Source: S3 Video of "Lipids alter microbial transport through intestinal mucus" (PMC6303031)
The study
The authors film and track E. coli swimming in buffer or in pig intestinal mucus, with or without a model "fed state" intestinal medium containing bile components and lipids (soybean oil, sodium oleate, monoglyceride).

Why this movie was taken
It shows bacteria and lipid together, without mucus. E. coli MG1655 expressing GFP (green) were incubated for 30 min in fed state medium and filmed in maleate buffer-based medium. Lipid emulsion droplets are stained with BODIPY (red). For this type of imaging the sample was held between two coverslips to limit drift, and the lipid coalesced into larger droplets, up to about 60 µm. Single panel, widefield fluorescence, 20x. Green and red were captured in consecutive 20 s videos and then overlaid, so the two colours were not recorded at the same moment. The caption gives 20 s in total; the file has 252 frames (about 0.08 s apart if they span 20 s), although the methods state 30 frames per second. No clock or scale bar. Bacteria can move in and out of focus.

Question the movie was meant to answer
How do the bacteria move in a medium containing lipid droplets, both near the droplets and away from them?

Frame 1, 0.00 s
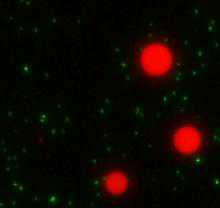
Motile E. coli share a liquid here with drops of emulsified fat, much as gut bacteria would after a meal. From other work, MG1655 swims by turning several flagella with motors driven by proton flow: counterclockwise rotation bundles the filaments and pushes a run, and clockwise rotation of one or more motors loosens the bundle and causes a tumble that reorients the cell. BODIPY partitions into the oil, marking the droplets. Bile components, oleate and monoglyceride probably coat the oil surface, where oleate and bile salts would add negative charge. They also form micelles too small to resolve here.

Without mucus to obstruct them, the bacteria test whether lipid itself alters swimming: cells could stick to droplets, circle along their surfaces, be deflected, or pass by freely.

At the start, GFP-expressing cells are scattered singly and in a few close pairs or small groups, with dimmer ones probably out of focus. Three large droplets are round, as interfacial tension would make them after coalescence. A few cells lie near their edges, but no dense bacterial coat surrounds them, arguing against massive adhesion after 30 min. Because the channels were recorded consecutively and dye glare could hide cells, apparent contact is uncertain. One frame cannot show which cells are swimming.

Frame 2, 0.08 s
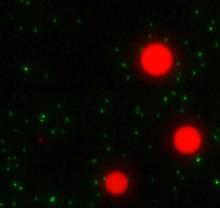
Over this first step the bacteria hardly move: cells beside the droplets and cells in open liquid keep nearly the same positions and neighbours, and the close pairs and small groups stay together. This does not yet show that they are non-motile. From other work, E. coli runs at roughly 20 µm/s in buffer, so even a swimming cell would cover only about 1.5 µm in 0.08 s, less than a body length, and Brownian jostling would move it by a few tenths of a micrometre. The tiny shifts of some dim cells could be either, and their slight brightness changes are within frame-to-frame flicker.

No cell visibly darts, so a fast-swimming majority looks unlikely, but slow swimming, drifting and attachment all remain possible. Cells at the droplet edges are no stiller than the rest, so there is no sign yet that the lipid is holding them.

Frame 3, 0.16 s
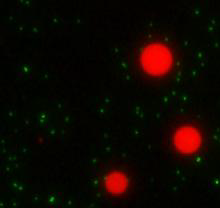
Many bacteria are already creeping rather than holding their places, though the close pairs and small groups stay together. If the largest droplet is near the reported 60 µm, the typical cell has shifted about 1.1 µm since the start, roughly twice what Brownian jostling of a cell-sized body would give, and about one in seven has gone more than 2 µm. Weak swimming is therefore the better explanation for much of this.

Full-speed straight runs are uncommon but present: one cell in open liquid to the right of the largest droplet and one far from fat have each gone about 3.6 µm, near 20 µm/s, as a working flagellar bundle would give. Directions differ between cells, so a shared flow does not explain the movement.

The bright cell beside the right-hand droplet shifts about 2 µm, mostly sideways round the droplet, so it is not rigidly fixed to the oil. Motion along the focal axis could still be missed.

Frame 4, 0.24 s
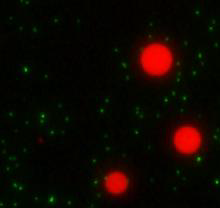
The bacteria are spreading from their starting points faster than thermal motion allows, so weak swimming is probably widespread. On the assumed scale the typical cell is about 1.6 µm from where it began and roughly four in ten have passed 2 µm, whereas diffusion would move a cell-sized body only about half a micrometre in this time. The two fastest have gone about 4 µm, some 17 µm/s, but such runners are few.

Beside the largest droplet, two cells of the short row keep their spacing and do not slide quickly along the oil edge, while the cell at the end of the row inches away. The bright cell by the right-hand droplet has moved about 3 µm. Cells near fat therefore include both slow and moving ones, as open liquid does, and nothing yet suggests capture by lipid or general attachment to the coverslip. Why most swim slowly is not shown; low motor activity, frequent reorientation or movement along the focal axis could each contribute.

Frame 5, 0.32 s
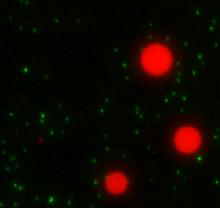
The bacteria are swimming persistently, most of them slowly. Most cells continue in roughly the direction they had already taken, which thermal jostling would not produce: on the assumed scale the typical cell is now about 2 µm from its start, near 6 µm/s, and one in five has passed 3 µm. A cell in open liquid to the right of the largest droplet and another far from fat have each gone about 6 µm in a sustained run, 18–19 µm/s, so fully working flagellar bundles are present in this medium.

The bright cell beside the right-hand droplet has moved about 4 µm, mostly round the droplet rather than straight away from it. That argues against fixation to the oil, though a wall can also steer a swimmer. Because the oil was recorded separately, its spacing from any cell cannot prove contact. The pairs and small groups, near fat and in open liquid, have not yet dispersed, as expected for slow cells over a third of a second.

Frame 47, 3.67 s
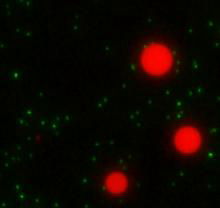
The bacteria have rearranged by swimming, and a few have made long runs. Taking the largest droplet as 60 µm, the median tracked cell has a net shift of about 18 µm since the start; diffusion would give 2–3 µm. A cell in open liquid has run about 70 µm nearly straight from beside the largest droplet toward the right-hand one, near 19 µm/s, and several others far from fat have gone 35–45 µm at 10–12 µm/s. The bright cell by the right-hand droplet has swum about 25 µm outward and the bright isolated cell on the far side about 23 µm the opposite way, at 6–7 µm/s. Such varied directions and speeds rule out a uniform flow.

Other cells lag: of the central pair, one has shifted about 11 µm and the other only 4 µm, which slow swimming or drift could explain.

Beside the largest droplet two cells of the original row linger while another has left, and a cell from open liquid has just reached its edge. Departure from one droplet and approach to another argue against strong capture by lipid. The large droplets stay fixed, probably confined between the coverslips.

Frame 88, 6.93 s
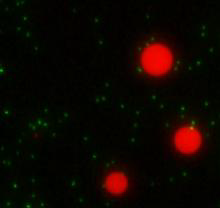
The bacteria meet the fat surfaces at swimming speed and are not stopped by them. The cell that reached the largest droplet went straight over its rim at about 14 µm/s for some 2.5 s and is now pulling clear on the other side. Its path was nearly straight rather than wrapped round the curve, so it may have passed above or below the widest part of the oil.

At the right-hand droplet one cell, which had swum in at roughly 13 µm/s, overlaps the rim and slides along it, about 3 µm in the last third of a second. The long-distance runner has come another 60 µm and closes on the same spot. Steering of swimmers along surfaces by hydrodynamics is known for E. coli and trapping near drops is predicted by models [PMC5082759, PMC6422982]; that may be happening here, but overlap is not proof of contact.

Far from fat, the bright isolated cell has gone about 28 µm farther, to the edge of the field. The central pair shifts only 4 and 10 µm, so motility is uneven. The bright cell once beside the right-hand droplet has left the field or focus, and no coat is forming.

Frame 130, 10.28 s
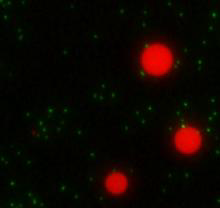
The bacteria show mixed motility, with fast runners among slow cells. A lone cell left of the largest droplet advances about 5.5 µm in the last third of a second; it has run almost straight from the field edge and has covered about 55 µm since 6.93 s, near 16 µm/s, so its flagellar bundle is working well and it has hardly reoriented. The cell that crossed the largest droplet's rim has swum off into open liquid.

At the right-hand droplet the two arrivals met on the rim and parted. One continued over the top and is now leaving on the far side; the other, which had approached near 20 µm/s, has slid about 15 µm the other way at only 6 µm/s. Drag and steering near the surface probably slow it, although the two overlapped briefly and could have been confused.

Beside the largest droplet one cell of a close pair has not moved measurably, so it is probably attached, perhaps to the glass, while its partner creeps about 4 µm. Another has slid about 8 µm along the opposite rim. The central pair shifts 4 and 10 µm; slow cells across the field share a bias in direction, so drift probably contributes. Still no coat accumulates.

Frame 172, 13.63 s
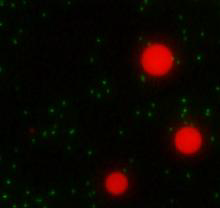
The bacteria keep mixing active swimming with slow drift, and contact with fat remains loose. The bright cell that slid along the top of the right-hand droplet has probably let go: from about 12 s it drew back from the rim and it now lies some 30 µm out in open liquid. It overlapped two dimmer cells on the way, so its identity is likely rather than certain. Fainter cells remain near the rim.

Left of centre, two neighbouring cells converge until they overlap within the last third of a second, roughly 10 µm/s, probably passing at different depths. In the central group the original pair has moved 6.5 and 9 µm, while two other cells have swum in beside it since the start, so this gathering arises at least partly from cells crossing paths.

At the largest droplet, the creeping cell has slipped past its motionless neighbour and now overlaps the rim, while the cell on the opposite edge sits about 9 µm farther along and slightly outward. The motionless cell has stayed within about 1 µm since 6.93 s, unlike cells drifting nearby, which points to attachment. No bacterial coat is accumulating.

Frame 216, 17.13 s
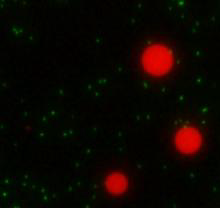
The bacteria have loosely gathered at one fat surface: four faint cells now sit at the top of the right-hand droplet, where fewer lay at 13.63 s, and they nearly hold their spacing for the last third of a second. Hydrodynamic or steric trapping probably slows their departure, though some may lie above or below the oil. The gathering coincides with an escape: the bright cell that had drawn away from this rim has run straight off for about 60 µm at 18 µm/s, so time near fat did not disable its flagella.

A tight group of about three cells has formed in open liquid far from fat, so clustering need not mean lipid attraction. At the largest droplet, one cell still does not move and another on the opposite side shifts less than 3 µm, while a third has crept about 13 µm along the rim at nearly 4 µm/s. Retention therefore varies from cell to cell, and no coat forms.

An isolated cell in open liquid that had been moving has shifted only about 1 µm, while most slow cells still share a drift direction, so it has probably become attached or is holding against the drift.

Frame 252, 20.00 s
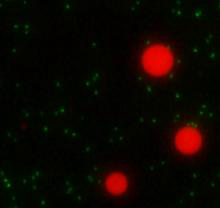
The bacteria end the clip with a few cells loosely held at fat surfaces while others still run through open liquid. At the top of the right-hand droplet about three cells sit close together at the rim; at least one swam in from the droplet's flank during this interval, and two fainter cells lie just outside. The small cluster is therefore exchanging members. By contrast, the tight trio far from fat has loosened to spacings of 10–20 µm on the assumed scale, which mildly favours some surface retention, probably hydrodynamic or steric.

Around the largest droplet, the motionless cell and one on the opposite side shift only about 1–2 µm, while the creeping cell slides about 8 µm farther along the edge. Two more swimmers are arriving: one has come about 29 µm at 10 µm/s and is now near the rim, and the long straight runner has covered another 41 µm at 14 µm/s and is about 18 µm short of it. Roughly six cells lie near this droplet, far from a coat, so strong adhesion remains unlikely.

The large droplets stay nearly fixed, making cell positions near them more trustworthy, though cells could lie above or below.

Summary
GFP-expressing E. coli here swim actively but unevenly among oil droplets, with slow liquid drift probably superimposed. Flagellar propulsion is inferred, since filaments are unlabelled. Distances assume a 60 µm largest droplet, and speeds a 20 s file. Already by 0.32 s the typical cell had moved about 2 µm in a steady direction, and two had gone about 6 µm. Over one-second steps the median speed is about 5 µm/s and about a fifth of steps exceed 10 µm/s. Published means in buffer range from about 8 to 14 µm/s [PMC4938119, PMC5082759], so the runners are normal and the many slow cells lower the average. Several cells ran at 10–19 µm/s, some nearly straight for more than 10 s. Slow cells tended to shift the same way, and a few barely moved.

At the fat surfaces encounters ranged from a pass of about 2.5 s to stays of many seconds. One cell crossed the largest droplet's rim at about 14 µm/s (3.8 to 6.4 s) and swam on. Others lingered or crept along it at 2–4 µm/s; the kymograph shows cells at one place on this rim from about 2.3 to 5.0 s and 8.6 to 10.4 s, which are minimum stays. By 17.13 to 20.00 s a few cells had gathered on the right-hand droplet, but no coat formed.

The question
The movie answers this partly. Away from fat, the bacteria mix long runs, slow swimming and probable drift (3.67, 10.28 and 13.63 s). Near fat they pass, linger, slide along the rim and leave again (6.93 to 17.13 s). One-second speeds within 8 µm of a visible rim have a median of 4.5 µm/s, against 5.0 µm/s more than 60 µm away; the fastest tenth exceed about 10 and 13 µm/s. The droplets therefore neither stop motility nor capture cells in large numbers, although some cells are slowed or held for seconds.

The movie does not show whether the lipid medium as a whole changes speed, because it has no lipid-free control. Consecutive colour recording, unknown depth and dye glare leave contact uncertain, and overlapping cells can be confused. If the file really ran at 30 frames per second, speeds would be about 2.4 times higher.

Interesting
1. One cell probably shows a whole encounter with the right-hand droplet: it arrives near 20 µm/s (about 7 s), slides along the rim at 6 µm/s, draws away near 12 s and leaves at 18 µm/s. Surface drag and hydrodynamic trapping, predicted for swimmers at drops [PMC6422982], could slow it, and a reorientation could free it. Moderate confidence, since it overlaps other cells twice; test with 3D tracking of speed against distance from oil and droplet size.

2. A cell just right of the largest droplet, about 10 µm outside its visible rim, is the same cell throughout: it shifts 3 µm at first and then stays within about 3 µm to the end, while others drift or slide past. Attachment to glass is likeliest; an unseen surfactant layer is possible. High confidence in stillness, low in cause; test with confocal tracking and a fimbria-less mutant.

3. Several cells run nearly straight for 10–20 s, whereas published runs average about 1 s in bulk and 2 s near a wall [PMC5082759]. Coverslips suppressing tumbles, bile or lipid altering motor switching, or unresolved brief tumbles could explain this. Moderate confidence in the runs, low in cause; compare a lipid-free medium in the same chamber and a tumble-only or smooth-swimming mutant.

